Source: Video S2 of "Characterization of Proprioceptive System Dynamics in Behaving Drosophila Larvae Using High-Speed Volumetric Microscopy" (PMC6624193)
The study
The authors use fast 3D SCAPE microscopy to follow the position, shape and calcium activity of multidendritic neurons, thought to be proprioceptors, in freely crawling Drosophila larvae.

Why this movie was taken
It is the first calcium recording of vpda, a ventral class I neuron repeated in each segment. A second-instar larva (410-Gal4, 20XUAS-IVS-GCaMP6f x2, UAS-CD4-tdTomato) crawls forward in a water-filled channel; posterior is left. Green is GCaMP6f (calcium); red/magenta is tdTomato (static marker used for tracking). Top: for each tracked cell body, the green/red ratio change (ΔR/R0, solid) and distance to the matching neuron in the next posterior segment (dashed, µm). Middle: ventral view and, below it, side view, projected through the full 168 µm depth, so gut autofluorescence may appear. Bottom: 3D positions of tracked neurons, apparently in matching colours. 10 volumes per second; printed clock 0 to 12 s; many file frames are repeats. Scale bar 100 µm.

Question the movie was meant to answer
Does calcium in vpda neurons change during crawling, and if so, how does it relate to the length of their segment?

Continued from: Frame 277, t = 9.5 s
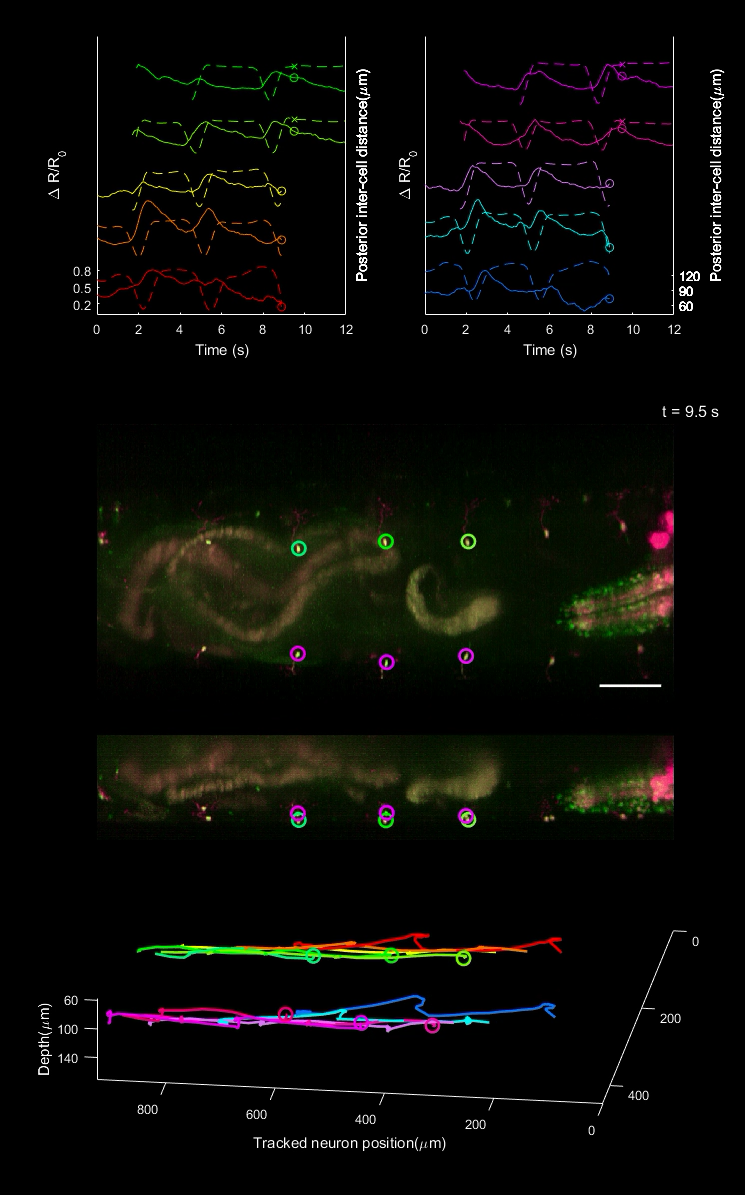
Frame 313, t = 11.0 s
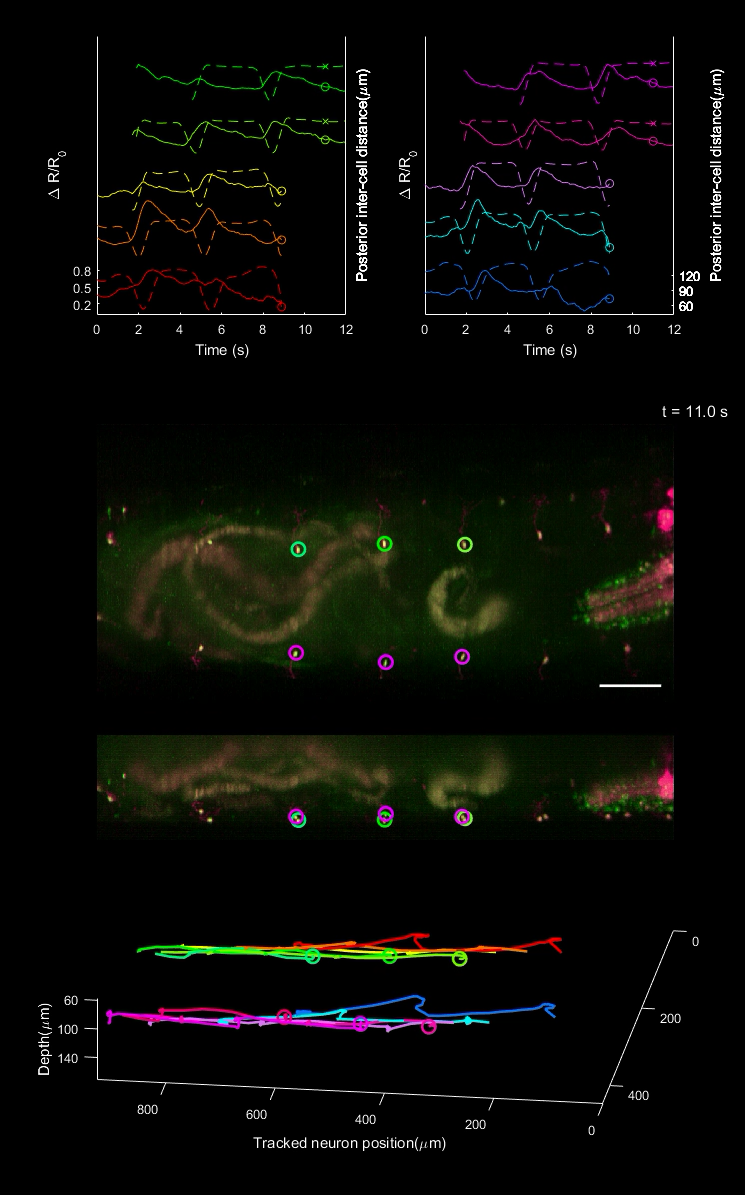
The larva pauses between waves, and vpda calcium keeps decaying at nearly constant segment length. GCaMP6f/tdTomato falls by about 0.1–0.2 in the fourth and fifth pairs on both sides, while their spacings stay near 130–140 µm and their somata shift by only a few micrometres. This third quiet interval repeats the first two: an extended segment does not sustain the signal. Since peaking, these cells have declined for roughly two seconds, longer than GCaMP6f's usual decay in other neurons, so calcium clearance or waning firing probably contributes.

Farther forward, the untracked second vpda on the leading side drifts gradually some 20–30 µm tailward and the third about 10 µm, modestly shortening those segments. Their partners move less where visible, so this may be a slight head bend or relaxation rather than a new wave.

The nerve cord still creeps about 25–30 µm headward, while the gut loop tightens as its rear edge closes toward its front. No visceral surge has begun.

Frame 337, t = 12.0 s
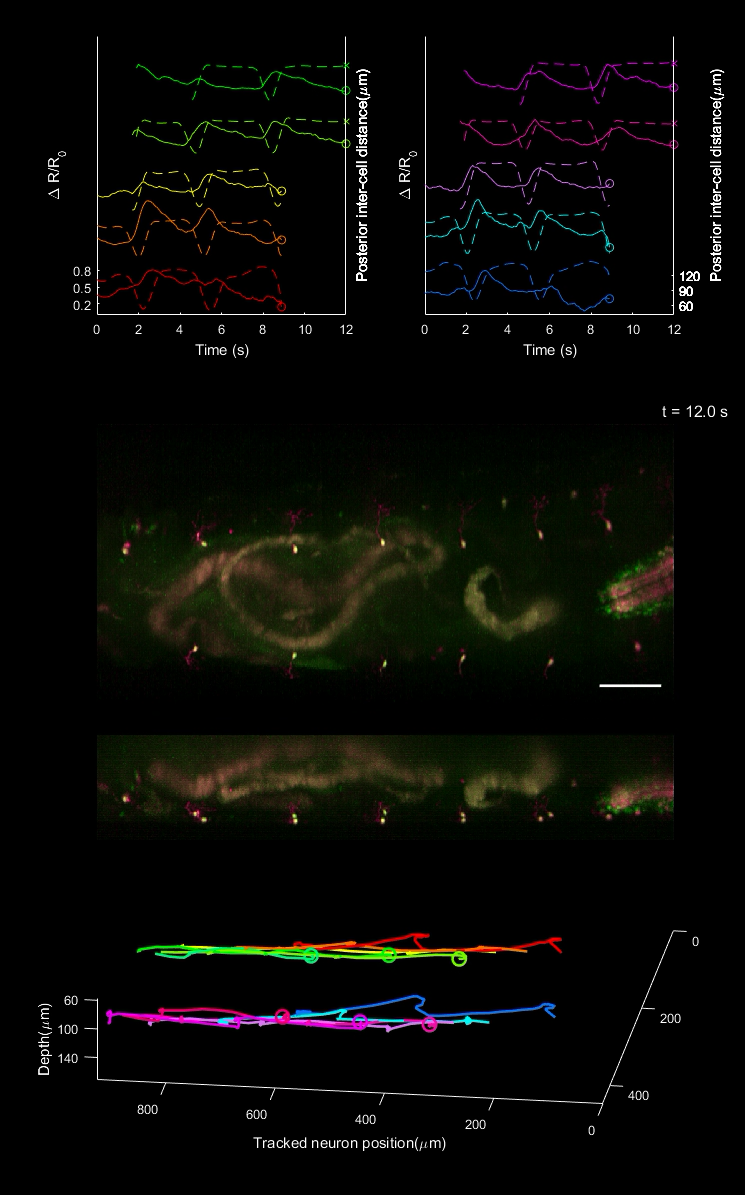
The larva begins what looks like a fourth stride: its viscera surge headward again while the middle segments stay extended. The gut creeps until about 11.5 s, then most of it advances roughly 60–75 µm. The nerve cord follows after about 11.6 s, moving some 45 µm as the presumed salivary glands withdraw headward. Behind the tracked cells, the next vpdas have moved perhaps 25 µm headward, so their segment is probably starting to shorten.

The fourth- and fifth-pair somata move only a few micrometres, with spacings near 130–140 µm. Their GCaMP6f/tdTomato ratios still fall by up to about 0.1, so organ movement again evokes no rise, and the recording ends before this wave reaches them.

Across three waves, vpda calcium did change with crawling: it usually rose as a segment shortened, often peaked later, and decayed at full length. This supports sensing of contraction-linked folding, with variable front responses; separating mechanical input from motor-linked input would require perturbation.

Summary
Each segment's left and right vpda neurons spread dendrites under the ventral body wall and send axons toward the nerve cord. In each stride the viscera surge headward first (about 0.5–1.2, 3.5–4.4 and 7.5–8.1 s), while most mid-body somata stay nearly still and calcium shows no shared rise. A contraction wave then runs tail to head (about 1.4–3.0, 4.1–6.1 and 7.8–9.5 s), shortening each segment from roughly 105–150 to 50–70 µm before it re-extends. The dendrites pack into compact bundles as their segment shortens and later spread again. GCaMP6f/tdTomato usually rises by 0.2–0.5, and by about 0.75 in one neuron, starting with shortening. It peaks typically 0.3–0.6 s after the shortest length, often as the segment re-extends, then decays over one to two seconds at full length. Folding probably opens mechanosensitive channels, and calcium clearance plus GCaMP6f kinetics probably prolong the signal. Such a signal could tell the cord that a segment has contracted. A fourth visceral surge begins after about 11.5 s.

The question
The movie answers partly. It shows clearly that vpda calcium changes with crawling: ratios are low in extended segments at 0.0 s, high behind the first wave at 2.7 s, rising again in shortened segments at 5.1 s, low at 7.8 s and decaying at 12.0 s. The relation to length is a delayed transient after shortening, not a readout of length, since calcium falls while segments stay long (3.0–3.7, 6.1–6.9 and 9.5–11.0 s). Other work, imaging vpda dendrites with GCaMP6m, likewise found peaks shortly after maximal contraction, with a lag near 0.2 s (PMC7837678); the longer lag here may be because somata were measured. Responses vary: some neurons barely rise in a given wave, a few rise by 0.1–0.2 before shortening, and front tracking ends near 8.9 s. One larva without perturbation cannot separate folding from motor-linked input, nor indicator delay from a response to unfolding.

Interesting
1. The gut recoils about 140–150 µm tailward during each wave, while the nerve cord moves far less (2.0, 5.1 and 8.8 s). The gut may be drawn back as rear segments re-extend, with the cord separately tethered. The motion is certain, the cause a guess. Cutting gut attachments or tracking internal fluid with beads would test it.

2. The same side leads all three waves. This could reflect biased motor output, a slight bend or the channel wall. The lag is fairly certain, its cause unknown. Imaging left and right motor neurons in many larvae, with channel orientation reversed, would help.

3. The front pair rises by 0.3–0.4 in the first stride (2.3–2.7 s) but only about 0.1 in the second, despite similar shortening (5.4–6.1 s). This could mean adaptation, incomplete recovery or changed folding. I have low confidence, because tdTomato-rich glands overlie some of these somata. Repeated, measured folding with vpda-only labelling and electrical recording would separate these explanations.

